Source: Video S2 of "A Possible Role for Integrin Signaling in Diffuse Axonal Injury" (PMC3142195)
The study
The authors apply abrupt mechanical loads to cultured neonatal rat cortical neurons, either by stretching the substrate or by pulling magnetic beads attached to single cells, and test how attachment between cell and matrix affects the response.

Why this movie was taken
It belongs to the magnetic tweezer experiments, in which a paramagnetic bead on a neuron receives a short pull (100 ms, 0.5 to 5.5 nN; the exact force here is not stated). This bead is coated with fibronectin, which binds integrins; other cells received poly-L-lysine-coated beads, which attach nonspecifically. Neurons grew for 4 or 5 days on PDMS-coated coverslips coated with poly-L-lysine. The cell is loaded with the calcium dye Fluo-4, shown with inverted contrast (brighter fluorescence appears darker); the dye also outlines the cell. The red dot marks the bead location; the red arrow was added by the authors to point to a neurite. Single panel. Printed clock 0 to 21 min; the methods state imaging every minute after the pull. Whether 0 min is just before or just after the pull is unsure. Scale bar 50 µm.

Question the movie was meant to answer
Does the shape of the neuron change after a brief pull on the bead, and if so where and when?

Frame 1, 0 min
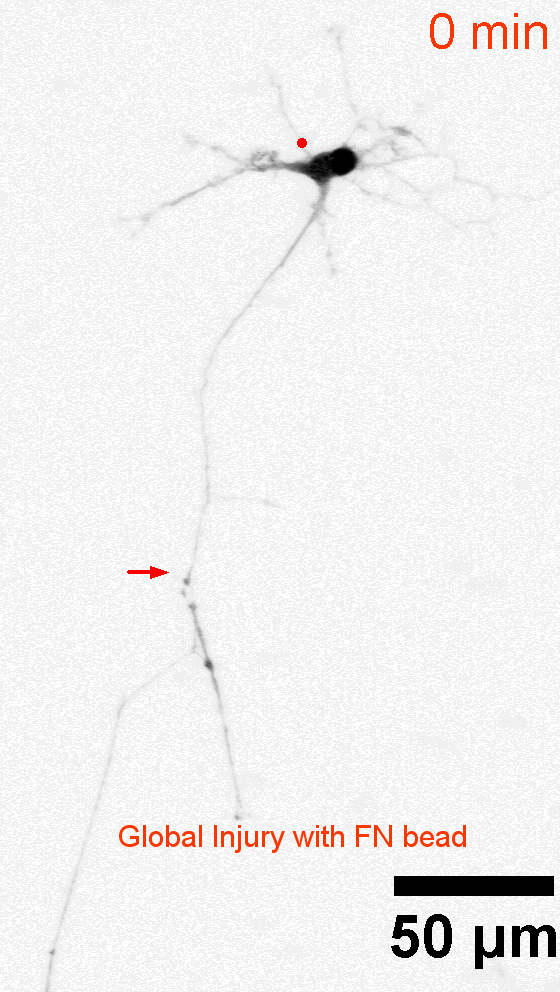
This young cortical neuron is already polarised: a compact soma gives rise to several short, thin, branched processes and one much longer neurite, probably the axon, which runs away from the cell, forks, and leaves the field. In such neurites, microtubules carry cargo and resist compression, while a spectrin-actin cortex bears tension and adhesions hold the process to the poly-L-lysine. The bead sits on or beside a fine process a few micrometres from the soma. Its fibronectin should engage integrins, which couple through talin and vinculin to actin, so a 100 ms pull could load the cytoskeleton well beyond the contact, whereas a nonspecific bead would mainly tug the membrane.

The neuron looks intact at this point. The soma has a sharp outline and retains Fluo-4, which argues against gross membrane rupture, and the proximal axon is smooth and continuous. Its strong somatic signal partly reflects cell thickness, so it cannot be read as high calcium. The distal axon already carries a few swellings near the arrow and just beyond it, well over 100 µm from the bead. They could be ordinary varicosities, stalled cargo, or very early injury if the pull has already happened; this frame alone cannot tell. They are the baseline for judging any later beading.

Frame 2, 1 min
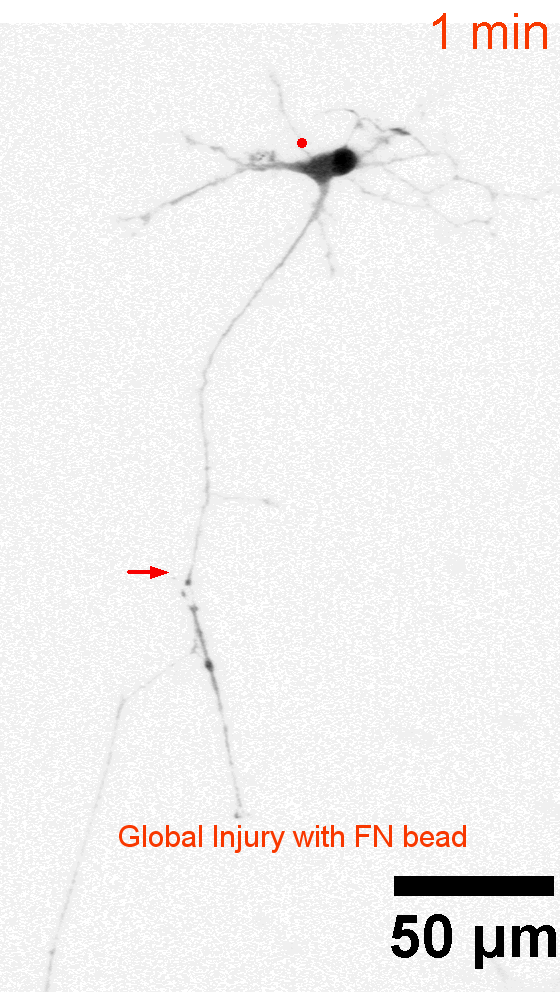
The neuron has probably lost the anchorage of one short process within this interval. The thin neurite that rose straight from the nuclear end of the soma, neighbouring the bead-side process, no longer follows that course; a curved process now arches back over the soma toward the bead side, its free part roughly 13 µm long. If this is the same neurite, its distal adhesions probably failed and stored tension in its actin-spectrin cortex let it recoil. Growth-cone collapse or direct displacement by the pull could look similar at this sampling. The process beside the bead stays extended, so the change is not confined to the contact.

Fluo-4 signal falls by at least a sixth in the soma, whose nuclear end was too bright to measure at 0 min, while the distal axon grows some 10–20% brighter. The axon's swellings are also narrower and sharper, so focus can explain its gain. A decaying somatic calcium rise would fit, but a changed focal plane could contribute; dye leakage is less likely with the outline intact. The axon keeps its path, and the baseline swellings near the arrow are essentially unchanged, so there is no clear new beading; slight roughness along the proximal axon is within the focus difference.

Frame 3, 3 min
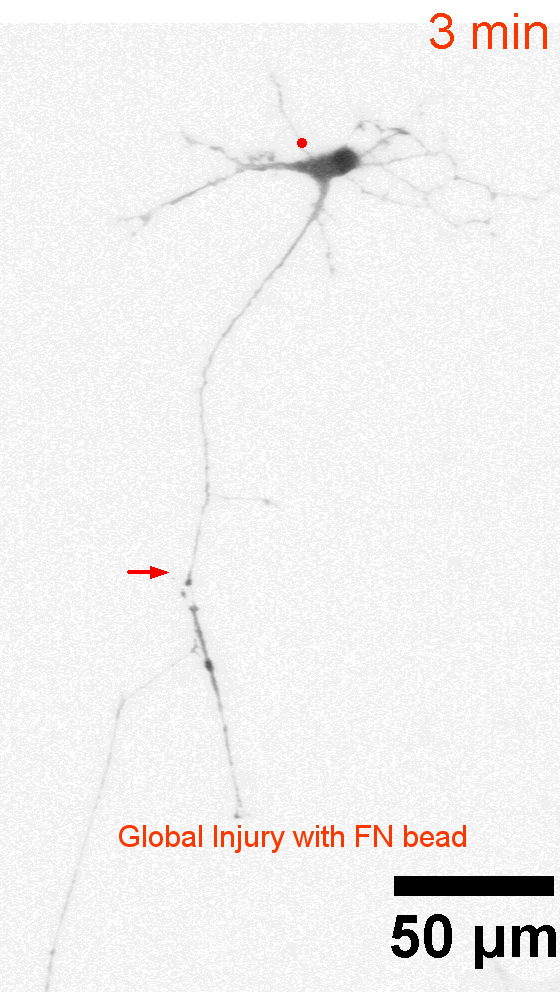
The disturbed process at the nuclear end of the soma is no longer visible beyond a compact knot joined to the neighbouring branches. Its free stretch, which arched toward the bead side, cannot be detected, and the link from knot to soma is fainter. Continued recoil of an unanchored neurite under actomyosin tension would do this, but so would a loose process swinging above the focal plane, or thinning until its dye is too faint to see, so withdrawal is not shown. The bead-side process is still extended, so the visible remodelling remains away from the contact.

Somatic Fluo-4 falls by a further fifth, most clearly over the nuclear end, while the distal axon is as bright or slightly brighter. Uniform bleaching would dim both, so a decaying calcium rise, with pumps and exchangers clearing the ion, is the likelier reading; a change in soma thickness or focus remains possible. The soma outline stays intact. The axon keeps its path and the swellings near the arrow are unchanged, so there is no sign yet of spreading beading.

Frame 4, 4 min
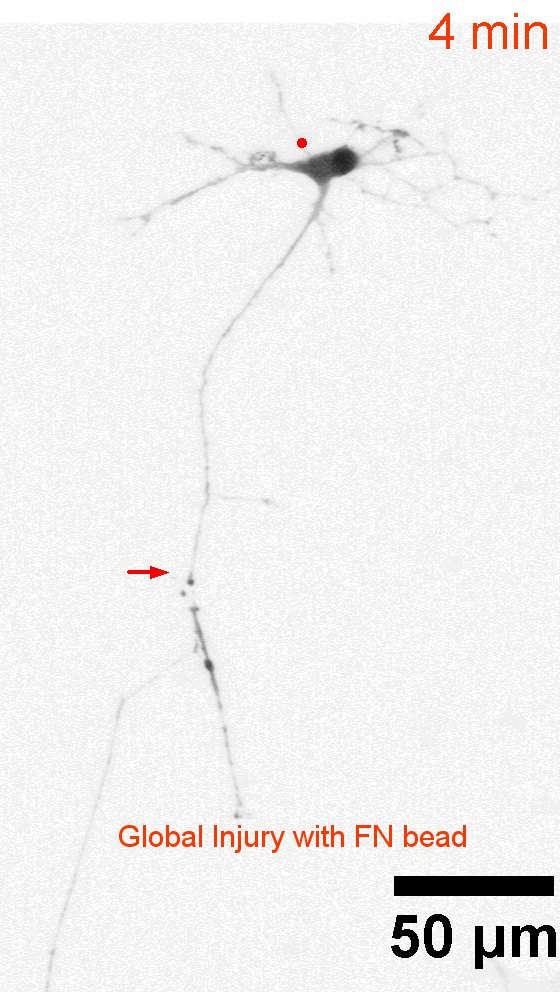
The neuron's short branches at the nuclear end of the soma are moving back and forth rather than steadily recoiling. A thin process again reaches about 9 µm from the knot toward the bead side, and a short side-projection now hangs from the thickened neighbouring branch. Actin-driven protrusion and retraction could do this within a minute, as could a loosely attached process swinging above the substrate. The focus may have moved upward, since several thin processes by the soma look fainter, so part of this may be a raised process coming into view. The veil-like structure on the opposite dendrite is also clearer, perhaps a membrane ruffle.

Somatic Fluo-4 rises again by about 14%, which weakens the simple decaying-calcium explanation; a calcium fluctuation or focus could account for it. The bead-side process persists. The axon remains continuous up to the arrow, where the swelling looks slightly rounder and its link to the small bead beyond has dimmed by about half. That may be the first local thinning, but no new row of beads has formed.

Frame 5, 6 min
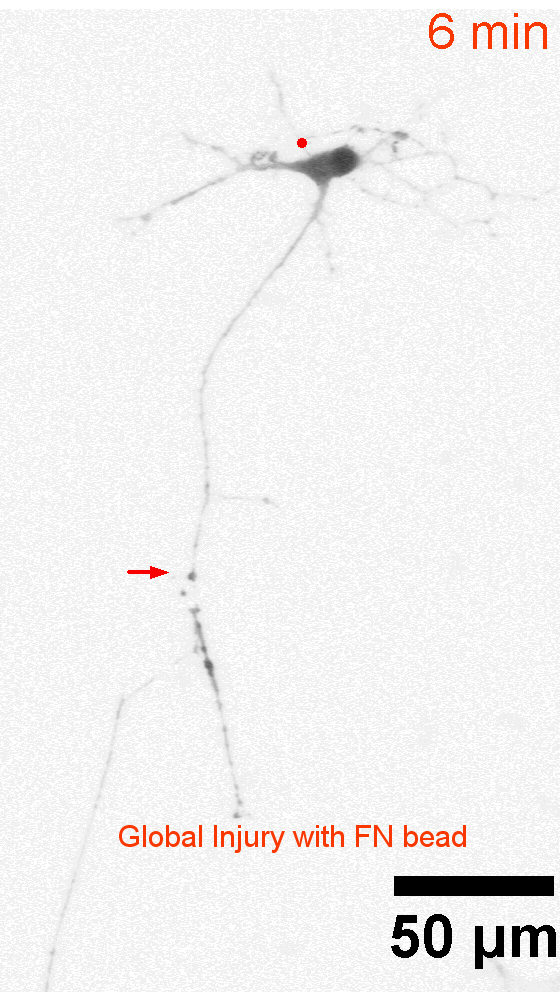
The distal axon now begins to fail in two places. The swelling at the arrow has moved 1–2 µm toward the soma and gathered about half as much dye again, as though cytoplasm were flowing into it, while its link to the small bead beyond has become barely detectable. Below it, the side branch has lost its dye over a stretch of about 5 µm between fork and bend, although the parts on either side hold their course and brightness. The thick segment is also breaking up into lumps. A weakened microtubule core, with cortical tension squeezing cytoplasm out of thin stretches, would fit all of these; cargo movement alone would not easily empty the branch. A strand too thin to show could still bridge either place.

The thin process over the soma now reaches the bead, about 15 µm from the knot. Its reach is close to that of the arch seen at 1 min, so a slack process settling into focus is at least as likely as filopodium-like growth. Contact with the fibronectin cannot be confirmed. Somatic Fluo-4 drops again, reversing the rise at 4 min; calcium may be fluctuating, but focus remains a possible cause. The soma outline and proximal axon remain intact.

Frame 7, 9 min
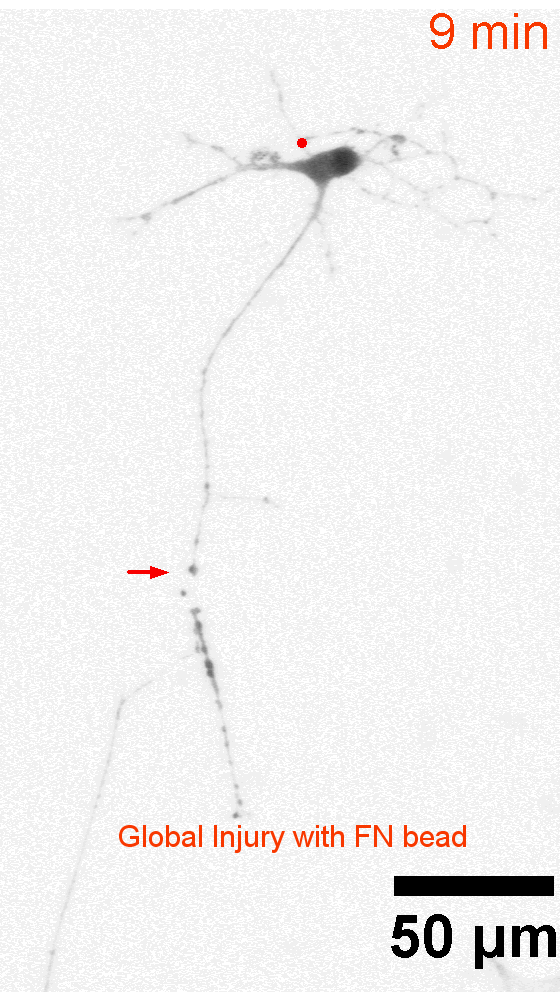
The axon is now beading along its distal part. Swellings stand out more sharply from the stretches between them, while the total dye there hardly changes, so cytoplasm is being redistributed along the axon rather than added. The thick segment beyond the arrow has resolved into more separate lumps, and small swellings have grown farther along and also upstream, including one where the short side spur leaves the axon. Local microtubule loss with cortical tension could gather cytoplasm into such beads. The isolated bead is no narrower than before, so sharper focus is not the main cause. The swelling at the arrow has shifted about another 2 µm toward the soma while the next thick segment stays put. That drift, under 1 µm/min, is far slower than typical fast transport and suits an axon shortening under its own tension, although stalled cargo could also creep. Almost no dye shows between swelling and isolated bead, and the side branch remains interrupted, but breaks are not proven.

The process over the soma still reaches the bead, so its new position has lasted. Somatic Fluo-4 rises only about 5% and the soma stays intact, so the clearest injury-like change lies far from the bead.

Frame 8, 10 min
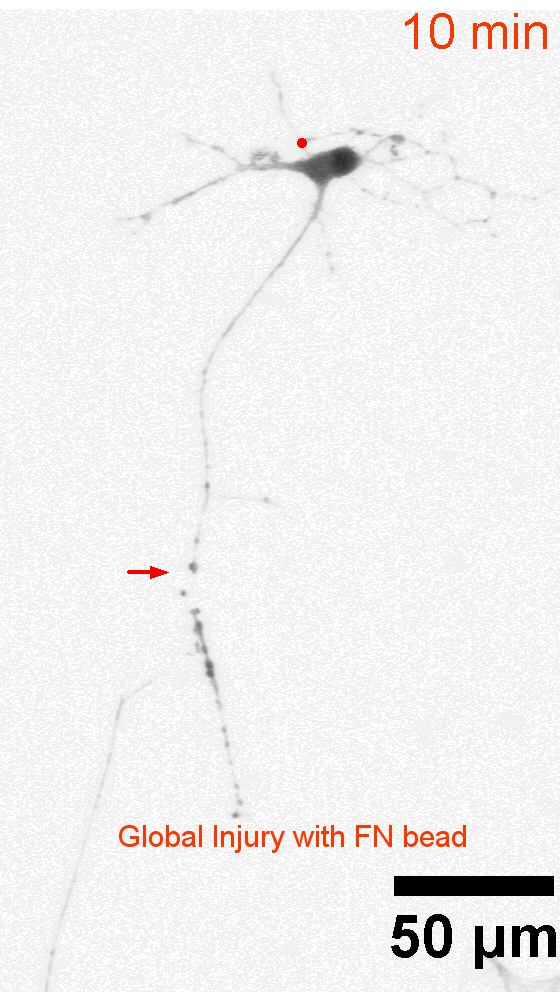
The axon keeps shortening slowly at its weak point, with little change elsewhere. The swelling at the arrow creeps roughly another 1 µm toward the soma while the small bead upstream of it, and the isolated bead and thick segment beyond, hold position. One such step is close to the measurement limit, but it continues the direction seen since 6 min. That fits cortical tension drawing in a short stretch whose core or adhesions have weakened, while the axon on both sides probably remains anchored. Dye between the swelling and the isolated bead is now too faint to detect. The side branch is still interrupted between its fork and bend, as it has been since 6 min, while its outer part keeps its course and brightness. This lasting gap is unlikely to be a flicker of focus, but a very thin strand could still cross it.

The process over the soma still reaches the bead, and the dendritic membrane patch shifts only slightly. The soma retains its sharp outline, and its Fluo-4 signal is about 10% above the 6 min level. That slow climb is too small and too open to focus effects to be called a calcium rise, and the distal axonal change is proceeding without visible collapse of the cell body.

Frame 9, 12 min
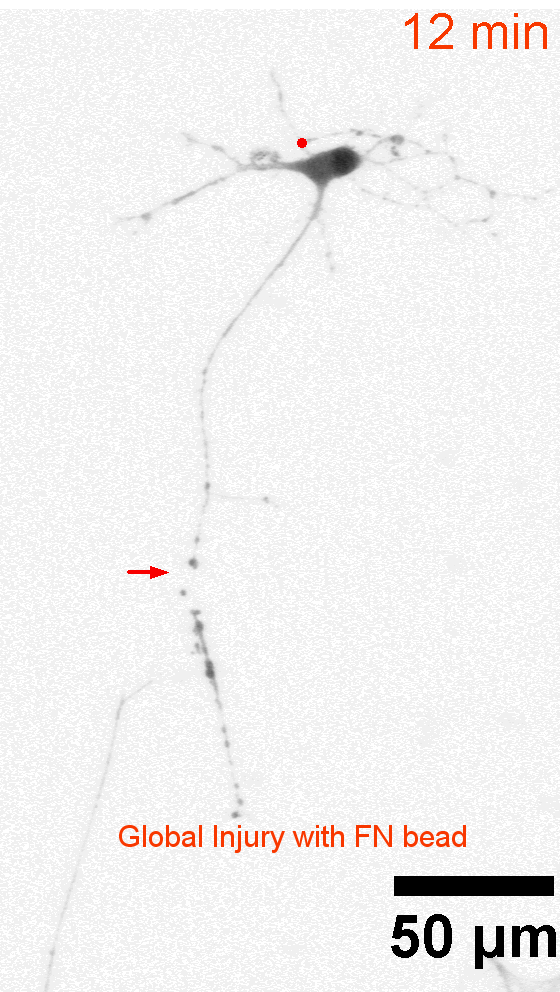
The axon is still shortening at its weak point, and the shortening remains local. The swelling at the arrow moves about 1.3 µm toward the soma, while the small bead upstream barely shifts, so the stretch between them contracts from roughly 8 to 7 µm; the soma-side axon is not sliding back as a whole. Cortical actomyosin is probably drawing cytoplasm from a locally weakened end into the swelling, much like a forming retraction bulb. The isolated bead and thick segment beyond stay put, presumably anchored. No dye-filled link shows across the roughly 9 µm gap, which favours severe thinning or a break, though a submicron strand could escape detection.

Beside the thick segment, a fine twig has condensed into lumps, and the empty stretch of the side branch has widened to about 9 µm by extending toward the fork, so this branch is failing too. The processes near the bead and the soma outline change little. Somatic Fluo-4 continues its slow climb, now about 14% above its 6 min level. It does so while the main axon still shows only slow creep at the weak point.

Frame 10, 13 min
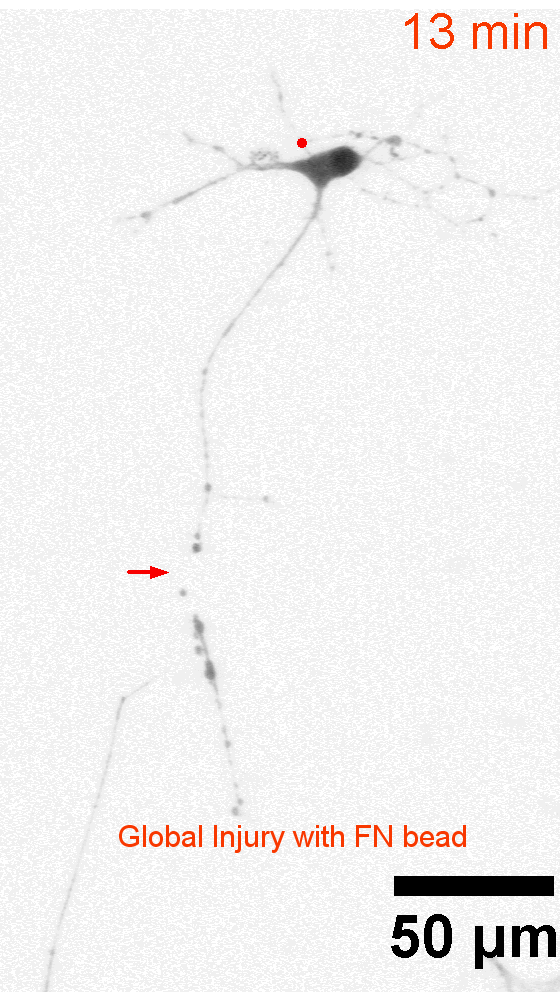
The axon has now almost certainly parted at its weak point. The swelling at the arrow recoils about 5 µm toward the soma in this interval, after moving only about 2 µm or less in any earlier one. The isolated bead beyond stays put, so the gap widens from roughly 10 to 15 µm. A sudden jump after slow creep suggests that a last thin strand or adhesion gave way and released cortical tension. The small upstream bead moves only about 1 µm, halving its distance to the swelling, so the recoil is still mostly local and the axon behind probably remains anchored. A dim surviving thread cannot be excluded.

The severed side is probably rounding up too: the cap on the thick segment merges into its neighbour, the twig's lumps gather into one round bead, and the far tip draws back about 1 µm, as membrane tension would favour. The distal axon is slightly out of focus here, which broadens and dims its beads and may exaggerate the merging.

The process over the soma fades near the bead, through retraction or focus. The soma keeps its outline and Fluo-4, rising only 2%, with no calcium surge accompanying the recoil at this sampling.

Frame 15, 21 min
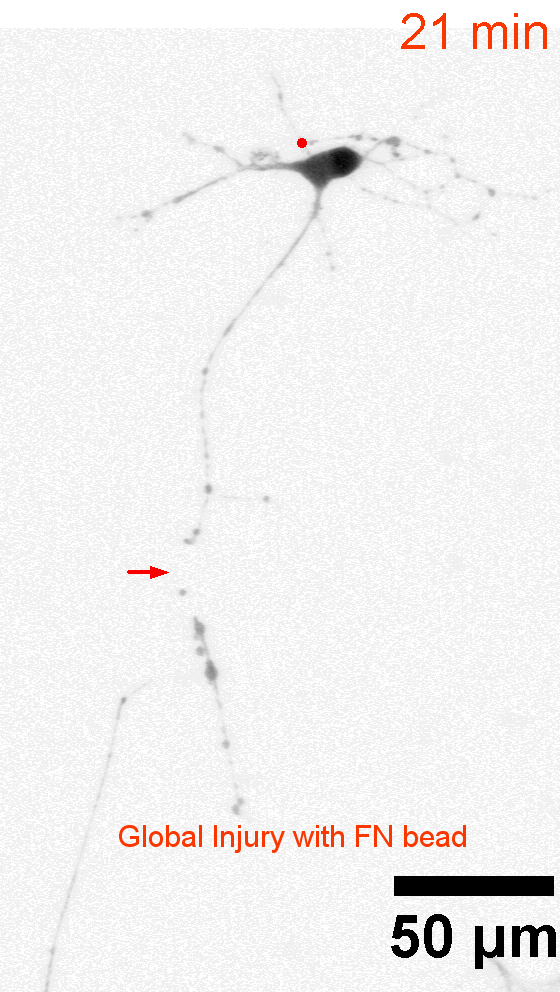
The axon stays parted and its soma-side stump has nearly stopped shortening, as though most of the releasable tension was spent in the earlier recoil. Across this interval, which has no new images between its ends, the gap to the isolated bead widens only about 1–2 µm. The terminal swelling swings sideways about 2–3 µm, so the stump now ends in a small hook. That freedom supports a break, while the little-moved side spur upstream suggests the axon behind is still anchored. The terminal swelling has also lost about two-thirds of its dye, while the beads on either side hold theirs. Its cytoplasm may have drained back into the axon or leaked, or the tip may have lifted from focus. The dye left on both sides suggests that the membranes have largely resealed.

The severed side persists as fewer, rounder beads, the side branch's empty stretch has lengthened to about 14 µm, and nothing has regrown across the gaps.

The soma's Fluo-4 signal rises by about a fifth, without a matching increase in the axon. Calcium could be rising, but focus or soma thickness could contribute. The soma remains intact. The process over the soma again reaches the bead, with a small swelling there, so its fading at 13 min was not lasting retraction. The clearest damage thus lies over 130 µm from the bead, though without an unpulled control its cause is not proven.

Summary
A cortical neuron keeps its thin neurites extended by balancing microtubule support and adhesion to the substrate against tension in the actin-spectrin cortex. A fibronectin bead should pass force to this system through integrins, as used to probe cortical neurons elsewhere (PMC4377573), although the coupling is not visible here. At 0 min the neuron is intact, with a few swellings already in the distal axon. By 1 min an upright short neurite has left its course; a thin process then swings in and out of view over the soma and lies against the bead from 6 min. Between 4 and 6 min the distal axon begins to fail: the swelling at the arrow grows and creeps toward the soma, its link to the next bead fades, and the side branch loses dye over about 5 µm. Beading is clear by 9 min. The swelling recoils about 5 µm between 12 and 13 min, almost certainly marking a break. By 21 min the stump has nearly stopped, its terminal swelling has lost most of its dye, and the separated segment survives as rounded beads. Local cytoskeletal failure followed by tension-driven shortening is the probable mechanism. The soma keeps its dye; its Fluo-4 signal falls and fluctuates to 6 min, then climbs slowly to 21 min.

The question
Yes, the neuron's shape changes, in two places and at two times. Short processes near the soma rearrange by 1 min and keep moving (1, 3, 4 and 6 min). The axon about 140 µm from the bead, with its side branch, fails from about 6 min and parts near 13 min (6, 9, 12, 13 and 21 min). The soma and proximal axon remain connected, with only modest changes in outline. The movie clearly answers whether, where and roughly when, but only partly whether the pull caused it. The pull's timing relative to 0 min is unsure, and there is no unpulled cell. In the authors' poly-L-lysine-bead example (Video S3), the largest swelling instead forms about 12 µm from the bead, around 20–27 min, which fits a more local injury; one cell of each kind is not a test. The 6 min image is shown again at 7 min and the 13 min image through 19 min, so nothing is known between 13 and 21 min. Focus changes also affect the finest processes.

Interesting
1. The axon parts beside swellings already present at 0 min, where its link holds to 3 min and then fades between 3 and 6 min. Weak cytoskeleton or adhesion could predispose this site. The location is clear, the cause a guess. Image microtubules and adhesions before pulling, and compare unpulled cells with similar swellings.

2. The side branch opens a dye-free gap by 6 min, well before the main axon recoils, and beads in the separated segment become fewer by 21 min as the far tip draws back about 2 µm. Cortical tension may empty thin stretches and merge cytoplasm after microtubules are lost. I am confident of the lasting gap and the coarsening, though softer focus from 13 min adds to the latter, and less sure of the mechanism. Test with taxol, blebbistatin and a membrane marker.

3. Somatic Fluo-4 climbs about 17% between 6 and 13 min and reaches about 39% above its 6 min level by 21 min. The climb starts before the recoil, so the final break did not start it; earlier calcium entry at failing sites, store release, or simply focus and soma thickness could. My confidence in calcium is low. Use a ratiometric calcium dye, faster imaging, calcium-free medium, and laser cutting at the same distance.

